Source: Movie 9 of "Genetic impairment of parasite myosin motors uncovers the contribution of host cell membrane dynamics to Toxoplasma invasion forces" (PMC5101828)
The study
The authors film Toxoplasma gondii tachyzoites, with or without particular parasite myosin motors, in contact with cultured non-phagocytic mammalian cells, and examine how parasite and host cell each behave.

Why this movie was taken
It follows the host plasma membrane and host F-actin together during contact with a tachyzoite lacking myosin A (ΔMyoA). The host is a living human U2OS osteosarcoma cell transiently expressing a plasma membrane reporter (PDGF receptor trans-membrane domain) and the F-actin reporter LifeAct; the parasite carries no stated fluorescent marker. Four panels, left to right: DIC; one fluorescence channel, apparently the membrane reporter; the other, apparently F-actin (fibres); and a colour overlay on DIC. The caption gives membrane-mCherry and LifeAct-GFP, but in the overlay the fibres are red and the other channel green, so colours may be swapped or the constructs may differ. Spinning-disk microscopy. Printed clock (min:s) runs from 00:00 to 23:36. Scale bar 5 µm.

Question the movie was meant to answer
What do the host plasma membrane and F-actin do around a ΔMyoA tachyzoite, where and when, and what becomes of the parasite?

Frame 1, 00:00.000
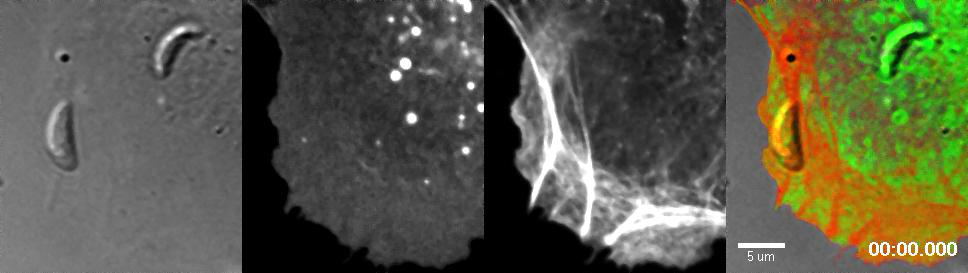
The host is a thinly spread U2OS cell, and a crescent-shaped tachyzoite about 7 µm long lies over its flat margin; a second parasite lies over the thicker, vesicle-rich cell interior. Tachyzoites normally glide and invade using MyoA, which works on parasite actin beneath their own plasma membrane. Secreted adhesins couple that force to the outside, so the parasite drives itself through a tight junction into a vacuole made largely of host membrane. Without MyoA, entry is known to be slow and inefficient, leaving more time for the host's membrane and cortical actin to contribute, resist or simply yield. The movie tests which of these happens.

At this moment the host looks like an ordinary adherent cell. Its F-actin forms thick stress fibres that end at the margin, probably at focal adhesions, with a finer meshwork between them. The membrane reporter is spread evenly over the thin margin, while bright round spots further in are probably endosomal or secretory vesicles. The marginal parasite overlies a stress fibre, but neither reporter outlines it: I see no membrane cup, ruffle or actin ring. It is therefore probably still outside, although a single plane cannot prove this, and the interior parasite's status is equally unresolved.

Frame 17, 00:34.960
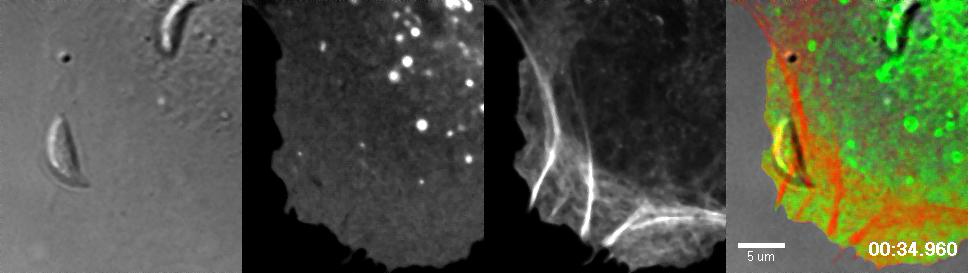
Both parasites shift position while the host shows only a trace of a response. The marginal tachyzoite creeps about 1.5 µm along its long axis, and its leading end tapers and swings toward the cell interior. At roughly 0.05 µm/s this is far below the 1 µm/s or more typical of wild-type gliding. Residual force from another motor such as MyoC, or rolling on a few adhesive contacts, could explain it. The interior parasite rears nearly end-on and shifts by several micrometres within the first 9 s, then largely stays put. So quick a displacement favours a loosely attached parasite on the host surface over one in a vacuole, but fluid drag could have moved it.

The host membrane reporter forms no cup or ring, but by 00:35 a short, faint dark slit lies beneath the parasite's leading half, where the reporter was even until 00:26. It suggests that the tip now dents the thin margin or lifts it out of focus. F-actin dims across the whole cell and then partly recovers, while the stress fibres keep their layout. That suggests a focus or exposure shift, perhaps with bleaching, rather than actin disassembly. Nothing indicates entry yet.

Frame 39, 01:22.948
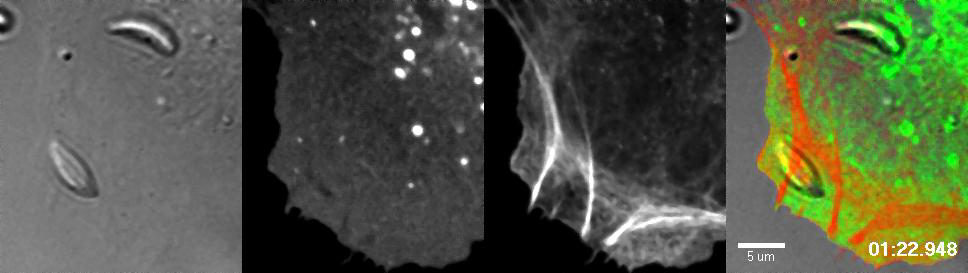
The marginal tachyzoite is now locally disturbing the host cortex. Between the two stress fibres, beneath its leading half, the fine F-actin meshwork starts to thin at about 01:01 and has become a dark gap by 01:10. The gap persists as LifeAct signal recovers elsewhere, so this is not another focus or exposure shift. The flanking stress fibres stay intact. The membrane reporter shows at most a faint dark streak there, with no cup or ring.

Over the same period the parasite advances roughly 2 µm, pivots and changes from a crescent to a spindle outline, probably by rolling on its long axis. It may be pressing the thin margin out of the focal plane or pushing the meshwork aside. Local disassembly is also possible: in other work, secreted toxofilin loosens host cortical actin. Entry remains unproven.

The interior parasite tips nearly end-on at 00:44, then lies flat by 00:52 and stays there, which strengthens the case that it is outside, held by few contacts.

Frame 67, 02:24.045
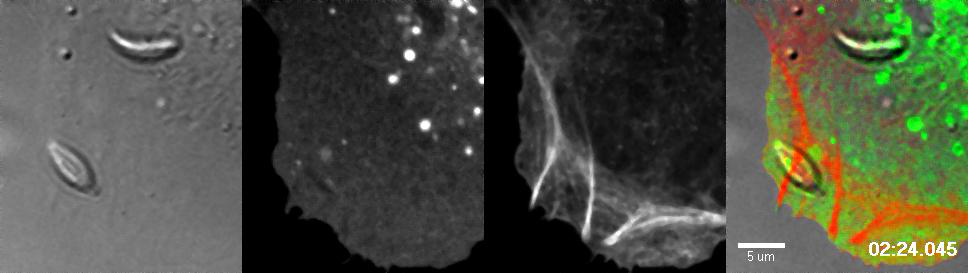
The marginal tachyzoite has stopped travelling and now seems firmly held, while the host beneath it begins to answer. An out-of-focus body, probably a third parasite drifting above the host, crosses directly over it between 01:53 and 02:02 at roughly 1 µm/s without dislodging it. By 02:11 its leading tip has drawn out into a small nub.

Under the parasite, the F-actin meshwork partly refills the gap, from about 0.4 to 0.6 of the level in the nearby cortex, between intact stress fibres. The membrane reporter's dark slit persists along the leading half, consistent with indentation. From about 02:15 a thin bright streak of membrane reporter lines the slit's inward side, brightening by 02:24, with a trace of F-actin beside it. This may be the start of a membrane fold, but no closed outline or actin ring appears, so it doesn't establish entry. A separate dim, round membrane-positive patch that appears at 02:24 against the parasite's inward flank could be a passing vesicle.

The interior parasite's curvature flips between 01:36 and 01:45, as the drifting body nears, consistent with rolling about its long axis and with remaining outside the host.

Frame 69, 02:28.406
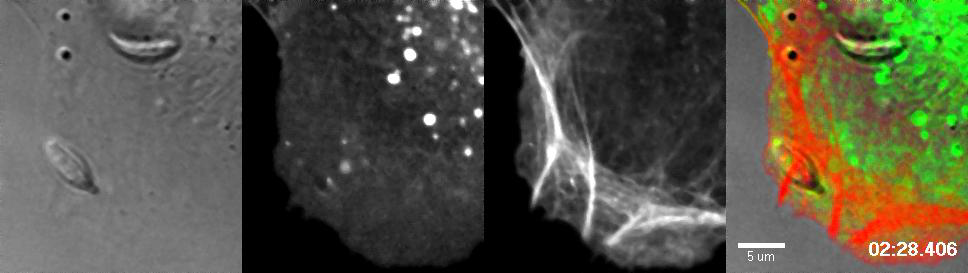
The host's response at the marginal tachyzoite's leading end now involves both reporters clearly. A compact F-actin spot, roughly half a micrometre across, stands in the gap between the stress fibres, and a small, curved bright patch of membrane reporter appears in the same place, about 1.5 µm behind the parasite's tip. F-actin brightens across the cell as the parasite's DIC contrast changes, so a focus or exposure shift probably helps to reveal the pair. It does not create them: the pair sits where the membrane streak was already brightening before the shift.

Matching signals suggest a small fold or protrusion of actin-filled host membrane, or a developing entry point. A fainter line of F-actin and membrane continues from the spot part of the way round a dark hole about 1 µm wide, where the parasite's tip narrows. This incomplete collar could be the rim of a cup or the surroundings of a junction; the parasite has barely advanced, so it isn't proof of invasion.

The round membrane patch noted at 02:24 seems to have shifted about 2.5 µm from its earlier site. If it is the same object, that favours a travelling vesicle over a protrusion.

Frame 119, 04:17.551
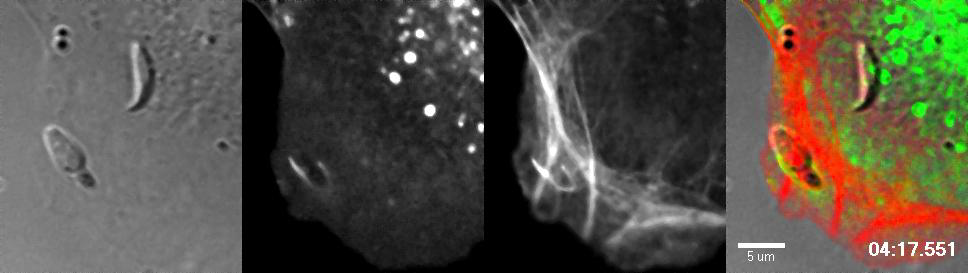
The host is now actively wrapping the marginal tachyzoite: the F-actin spot seen at 02:28 was the start of a growing membrane fold, not a focus artefact. Both reporters form a small hook by 02:33, two arms by 02:46 and a cup around the leading end by 03:38. By 04:17 the cup's outer arm has lengthened rearward along the parasite's flank. Stress fibres and vesicles each remain confined to their own channel, so bleed-through doesn't explain the match.

The fold's rear edge travels roughly 4 µm in 90 s while the parasite's tip barely advances. Host membrane is therefore moving over the parasite, probably pushed by actin polymerisation. A tip that stays still does not exclude entry: tachyzoites can also enter by capping, in which a poorly anchored junction slides rearward over them with the host membrane [PMC4316648].

From about 03:20 the tachyzoite narrows behind its front, leaving a bulb roughly 2 µm long. That could be a tight junction or squeezing by the host cup; internalisation remains unproven. Nearby, the host margin bulges and fine actin loops appear.

The interior parasite swings nearly 90° after 03:38, again consistent with being outside.

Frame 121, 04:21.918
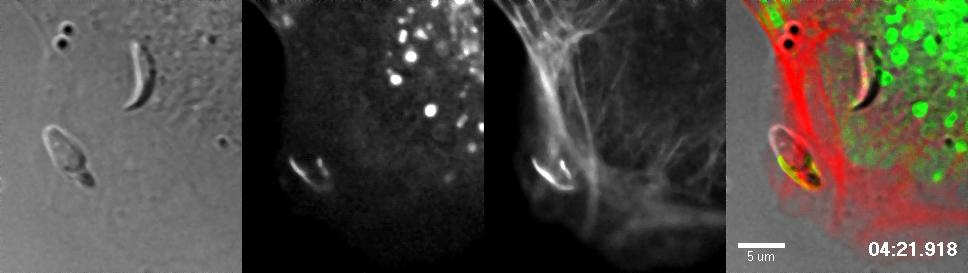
The cup around the marginal tachyzoite turns out to stand above the host's basal actin. Stress fibres and the fine margin loops blur and dim together while both cup reporters sharpen and brighten, so the focal plane has probably moved upward, and the brightening is not proof of new polymerisation. The stress fibres have not disassembled; they keep their layout.

At this level, F-actin and membrane reporter coincide in two walls: an outer one about 5 µm long, curving round the parasite's front, and an inner one about 2 µm long. This fits an actin-supported membrane fold rising along the parasite's flanks. The F-actin walls leave a gap on the inward side of the front bulb, where the lower section showed a continuous hook, but a dim band of membrane reporter bridges it. The bulb may therefore lie in a membrane-lined pocket with little F-actin on that side, while the rear body is plainly still open to the outside.

The outer wall's rear edge and the parasite barely move in these 4.4 s, and the constriction persists. Whether a junction or squeezing by the cup causes it remains unresolved. The interior parasite is unchanged.

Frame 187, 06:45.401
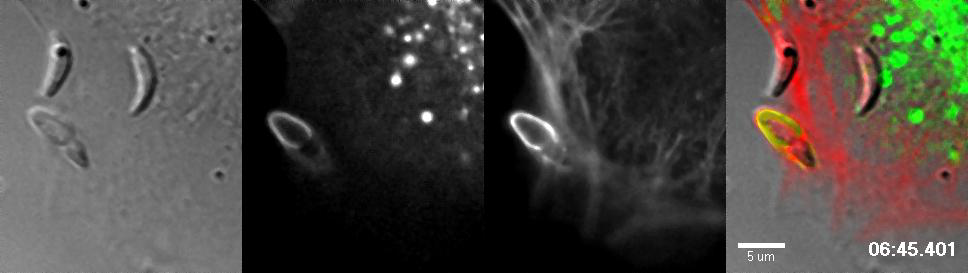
The host has now closed its actin-rich membrane fold around the back of the marginal tachyzoite. The fold moves slowly at first: to 05:32 mainly the inner wall extends, while F-actin and membrane signals around the front bulb thin, leaving two bright mid-body bars. Both walls then surge rearward, reach the back by 05:58 and form a continuous rear arc by 06:24. Local actin assembly probably drives the fold's rims, with disassembly or a focus shift explaining the dimmer front.

The parasite is not driving this closure by advancing. Its tip shifts about 2 µm backward, toward the cell edge, roughly half of it during the surge, perhaps as the fold drags or pushes it.

This supports host-driven wrapping, but one plane cannot show whether the membrane has sealed overhead. The constriction now lies where the bright loop meets the dim front coat, so junction and squeezing both remain possible. A newly arrived parasite beside it elicits no reporter response.

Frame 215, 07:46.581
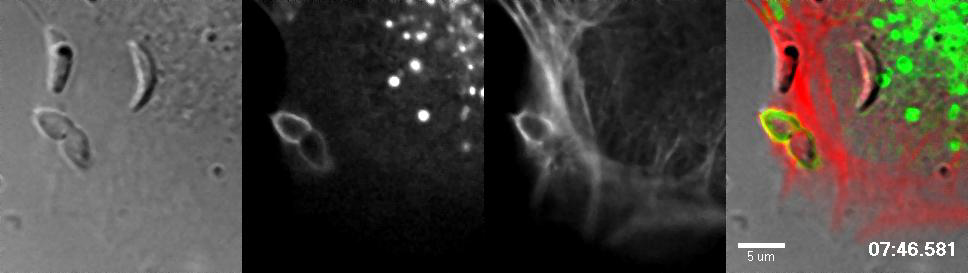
The enclosed tachyzoite now seems to be passing through the constriction, from the host's actin-rich fold into an actin-poor, membrane-lined compartment. Its rear lobe shortens from roughly 6 to 4.5 µm, while the front lobe lengthens from 3 to 4 µm and rounds out. The front tip barely moves, so the narrow waist shifts about 1 µm rearward along the body.

This favours a junction or tight entry opening over a fixed squeeze, with the front lobe probably in a nascent vacuole. A waist that travels back over a nearly still parasite resembles the capped junctions described in other work, in which the junction moves rearward with host membrane [PMC4316648]; no junction marker tests this here. The membrane reporter outlines the front lobe dimly, as expected for a single host membrane or partial exclusion of the reporter; the rear fold would have two layers.

F-actin around the rear lobe falls steadily from about 07:15, losing roughly a third by 07:46. The membrane reporter on the same loop and the neighbouring stress-fibre trunk hold their brightness, so the actin coat is really disassembling. By 07:46 the loop is puckered to a point at the back. Contraction or closure of the fold may push the parasite inward, but sealing and complete internalisation remain unproven. The neighbouring parasites elicit no response.

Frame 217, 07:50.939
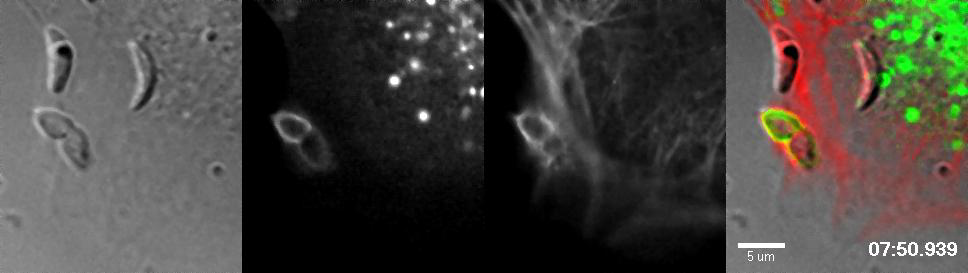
Neither the host nor the parasite changes measurably over these 4.4 s; what changes is probably the level of the host being imaged. Stress fibres beside the parasite and across the cell dim and blur together without altering their layout, while the actin close to the parasite stays comparatively bright, so the focal plane has probably moved up again. Both lobes, the waist and the puckered rear of the membrane loop stay in place.

At this level, F-actin borders the front lobe more clearly, especially on its outer side and near the waist, around a dark, round parasite profile. The membrane reporter still outlines this lobe only dimly. My earlier description of the front compartment as actin-poor therefore holds only for the lower section. This actin could be the remains of the original cup or host cortex displaced around a nascent vacuole; new assembly cannot be inferred from one refocused frame. Passage through the waist remains plausible, but complete internalisation is still unproven.

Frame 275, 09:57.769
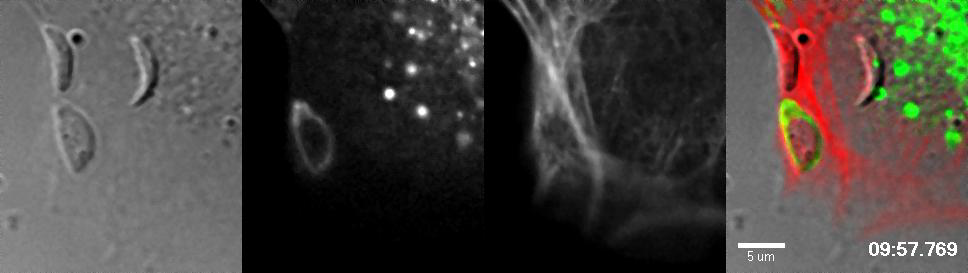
The tachyzoite now completes most of its passage through the waist, changing from two lobes into one smooth oval inside a membrane-lined compartment, probably a nascent vacuole. Most of the transfer occurs by about 08:34, then it slows: the rear lobe shrinks from roughly 4 µm to a cap under 2 µm, while the front compartment grows to about 6 µm. Its front tip barely moves, so the rear is drawn or pushed inward as the body swings round. This strengthens the case for entry through a junction-like opening over a fixed squeeze.

The host fold collapses behind the parasite into a membrane-rich cap. By 08:12 the F-actin there is no brighter than the blurred stress-fibre trunk beside it. It then fades only in step with that trunk while the cap's membrane reporter brightens, so most of the coat had already gone and little further loss can be separated from blur or bleaching. Fold contraction could drive the final step, or the emptied fold may simply collapse. Sealing and separation from the surface membrane remain unproven.

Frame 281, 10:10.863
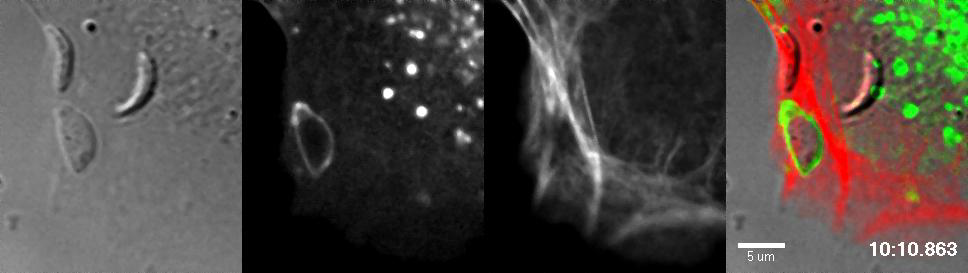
The tachyzoite now rests in its membrane-lined compartment, with the passage apparently complete or stalled. The compartment keeps its size and position, and the membrane-rich cap persists at the parasite's rear, so the outline and cap have not visibly separated. The host's stress fibres, fine filaments and margin sharpen together, mostly after 10:06, which suggests refocusing toward the basal cortex rather than new assembly. Even at this level the continuous membrane outline has no matching F-actin coat or rear loop. That supports clearance of the cup's actin after entry, leaving a mostly bare nascent vacuole among displaced host fibres. Actin higher up, and whether the cap has sealed, remain unresolved.

The interior parasite creeps about 2 µm toward the margin in 13 s, its two ends following roughly its own curve. A nearby floating particle drifts a different way, so simple bulk flow is an unlikely cause. This is probably slow residual gliding, powered by another motor, and fits a parasite still outside.

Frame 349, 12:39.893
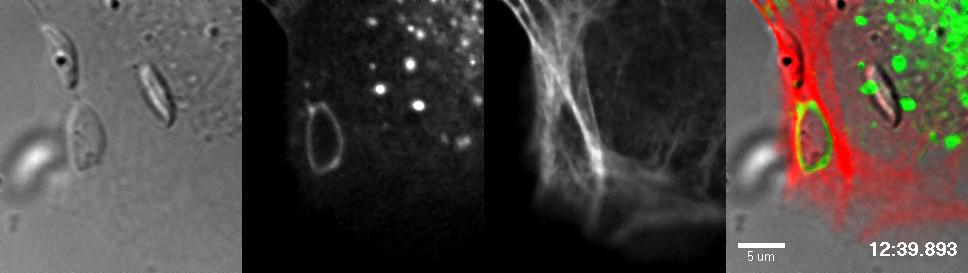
The host is tidying up the entry site: the membrane-rich cap left by its collapsed fold shrinks from a broad patch at the parasite's rear to a short tuft. Most of that loss comes by about 11:25, then it continues slowly. The cap's membrane probably flattens back into the cell surface or joins the vacuole wall; pinching off is also possible. The tuft still touches the outline, so separation from the surface remains unproven.

The compartment stays about 7 µm long but rounds from a teardrop into an oval, turns slightly and settles roughly 1 µm inward. No new actin coat or cup appears. F-actin overlapping its outer wall looks like an adjacent cortical fibre, although a coat along that side cannot be excluded. The tachyzoite now behaves as a passive resident of a probable vacuole lying between host fibres.

The interior parasite tips end-on at 10:37, lies down with reversed curvature by 11:03, then largely stays put. Such free pivoting again places it outside, and neither it nor the marginal neighbour elicits a cup.

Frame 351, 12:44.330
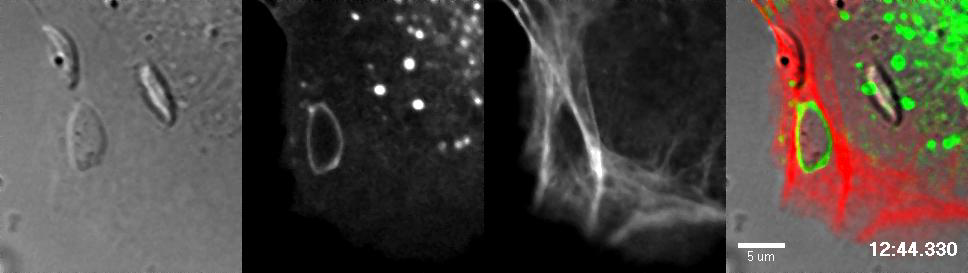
Neither the host nor the tachyzoite changes measurably over these 4.4 s, but the basal cytoskeleton comes into clearer view. The stress fibres, fine filaments and curved margin bundle sharpen together across the cell while keeping their layout, so the focus has probably moved down; this is not new actin assembly.

At this level, the F-actin along the compartment's outer side resolves into a straight fibre that runs about 3 µm past the compartment toward the margin instead of following its curve. That favours a neighbouring cortical fibre over the actin coat left open in my last note. The compartment fills a dark, actin-poor space between this fibre and the inner one, probably having pushed aside or excluded the meshwork.

The membrane outline remains continuous and the same size, so the probable vacuole seems stable. The small tuft still touches it, leaving separation from the surface unproven. The other two parasites stay put and draw no response.

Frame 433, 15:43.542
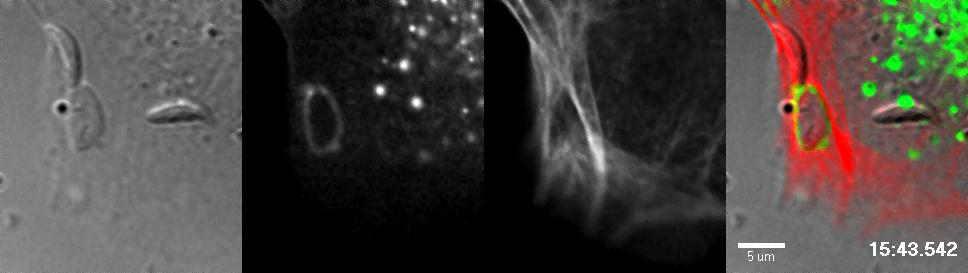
The vacuole-like compartment is now being displaced through the host cortex while keeping its roughly 7 µm length. It creeps nearly 2 µm toward the marginal neighbour, into the narrowing space between the converging stress fibres, at a steady 0.01 µm/s, far too slow for gliding. The cell margin stays in place, so this isn't whole-cell drift. The fibre array farther in moves about 0.5 µm in the same direction, so slow cortical contraction or flow could account for part of the displacement.

F-actin refills the space behind it as short, fanned filaments, visible by about 14:35 and clearer at 15:43. The meshwork may be re-forming or springing back where the compartment had excluded it, and could be pushing it along. The margin bundles and membrane outline blur by 15:43, so an upward focus shift may partly reveal this actin. No closed coat or second cup forms. Membrane thickenings persist at the ends, and the one at the parasite's leading end, opposite the entry cap, tightens into a knob. Sealing remains unproven.

The interior parasite stands end-on repeatedly and flops to either side of one nearly fixed pole. At 15:04 and 15:13 it lies outward across the stress fibre and over the compartment, and by 15:43 it lies inward again. This strongly places it above the host surface.

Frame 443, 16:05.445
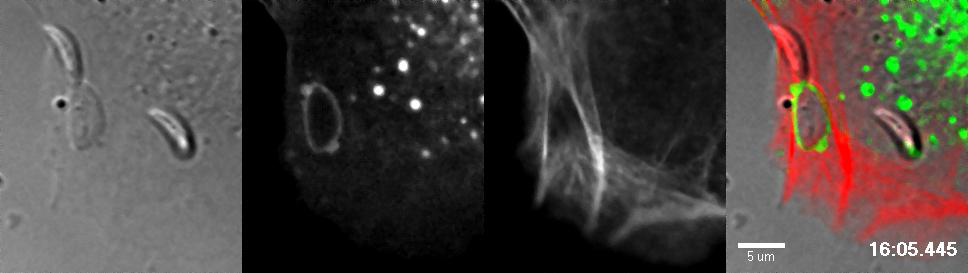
The host holds its vacuole-like compartment almost steady: it moves less than 0.2 µm toward the marginal neighbour in these 22 s, too little to tell a pause from continued slow creep, and the membrane outline keeps its size with no new F-actin coat. At 16:05 stress fibres, margin bundles and vesicles sharpen together, so the focus has probably returned to the basal cortex. The short, fanned filaments behind the compartment persist at this level, which strengthens the case that the meshwork has filled back in there rather than merely being revealed by focus. The membrane thickenings resolve into compact knobs at both ends. The one at the entry end may be a remnant of the collapsed fold; the other lies at the parasite's leading end, opposite the entry cap, so an attached vesicle or a local outgrowth of the vacuole membrane is more likely there. Sealing remains unproven.

The interior parasite swings about 70° between 15:52 and 16:01, then partly back, while one end stays nearly fixed. It is probably tethered near that pole and turned by residual motility or fluid movement, again fitting a parasite above the host. The membrane-positive spot at its free end was already there before the swing, so it is an underlying vesicle, not a cup.

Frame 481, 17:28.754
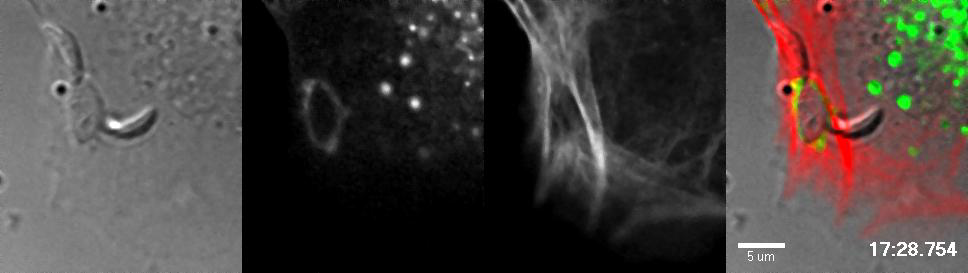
The host keeps its vacuole-like compartment nearly in place, with about 0.5 µm of slow creep, while the interior parasite is still pivoting freely above the cell. That parasite stands nearly end-on at 16:10 and repeatedly until 17:24, then lies flat by 17:28 with one end across the inner stress fibre and against the compartment's inner flank. Such tipping fits a body held near one pole and turned by residual motility or fluid. The membrane-positive spot stayed behind when the parasite left it, confirming a host vesicle, and no cup forms at the new contact.

The membrane knob at the compartment's leading end roughly doubles, so the host or vacuole is still adding or gathering membrane there. The outline keeps its oval form until 17:28, when it becomes angular, with a corner facing the inner stress fibre. A small vesicle that had hovered about 1.5 µm from that wall is no longer visible once the corner appears, so it may have docked. The arriving parasite pressing on the wall is another possibility, and membrane and margin actin also blur in this one frame, exaggerating the shape. The fanned filaments persist and no actin coat appears, so the host shows no renewed wrapping.

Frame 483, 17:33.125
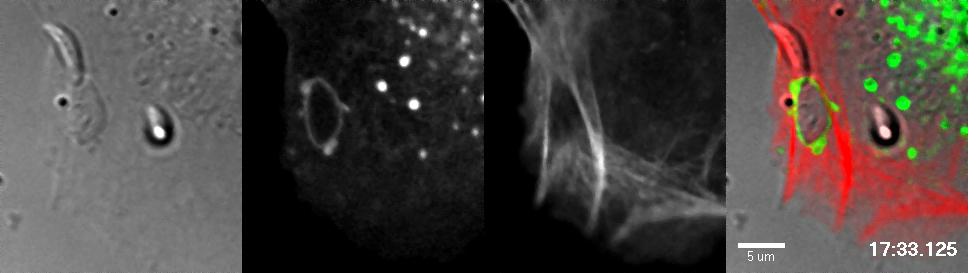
The interior parasite lets go of the vacuole-like compartment almost as soon as it touched it. Within 4.4 s the touching end swings up and away by about 5 µm, leaving the body nearly end-on roughly where its inner end lay. This fits a parasite outside the host, held near that inner pole and turned by residual motility or fluid. The host forms no distinct membrane cup or actin ring at this remaining contact.

With the parasite gone, the compartment wall reads as a smooth oval again, but the corner facing the inner stress fibre remains as a short membrane-positive rod standing off the wall. This weakens my earlier suggestion that the visitor was pressing the wall out of shape. The rod is more likely the vesicle that had been hovering beside the wall, now docked, although a tether drawn from the wall could look the same. Part of the angular look was probably blur, since vesicles, stress fibres and wall all sharpen together now. The end knobs and fanned filaments persist without an actin coat, so the probable vacuole looks stable, its sealing still unproven.

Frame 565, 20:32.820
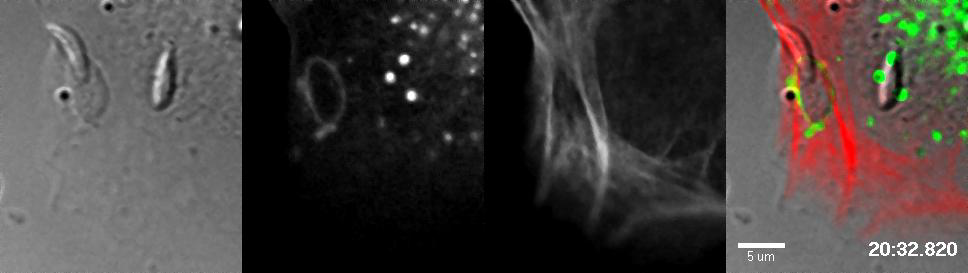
The host is again carrying the vacuole-like compartment through its cortex: it creeps steadily a little over 2 µm toward the marginal neighbour, whose inner end it now meets or overlaps. The speed, about 0.01 µm/s, matches the earlier drift, and the compartment keeps its shape. The inner stress-fibre array shifts about 0.5 µm the same way, so cortical flow or contraction, or the actin filling in behind the compartment, is probably moving it into the narrowing space between the fibres. No actin coat follows it.

The short membrane rod on the inward wall slides toward the neighbour's side, flattens against the wall and is gone by 17:46, as if a docked vesicle merged with the vacuole membrane or slipped out of the plane. The leading-end knob lengthens into a compact bar more than a micrometre long that travels with the compartment, so it is part of the vacuole or attached to it. Since it lies opposite the entry cap, it says nothing about sealing there. The membrane wall dims, but the margin's signal also fades and the fibres blur by 20:32, so bleaching or focus could explain it.

The interior parasite stands end-on at 19:05, lies outward by 19:31, is end-on again at 19:44 and lies inward over the vesicles by 20:02, flopping about one pole. It draws no cup, again consistent with being outside.

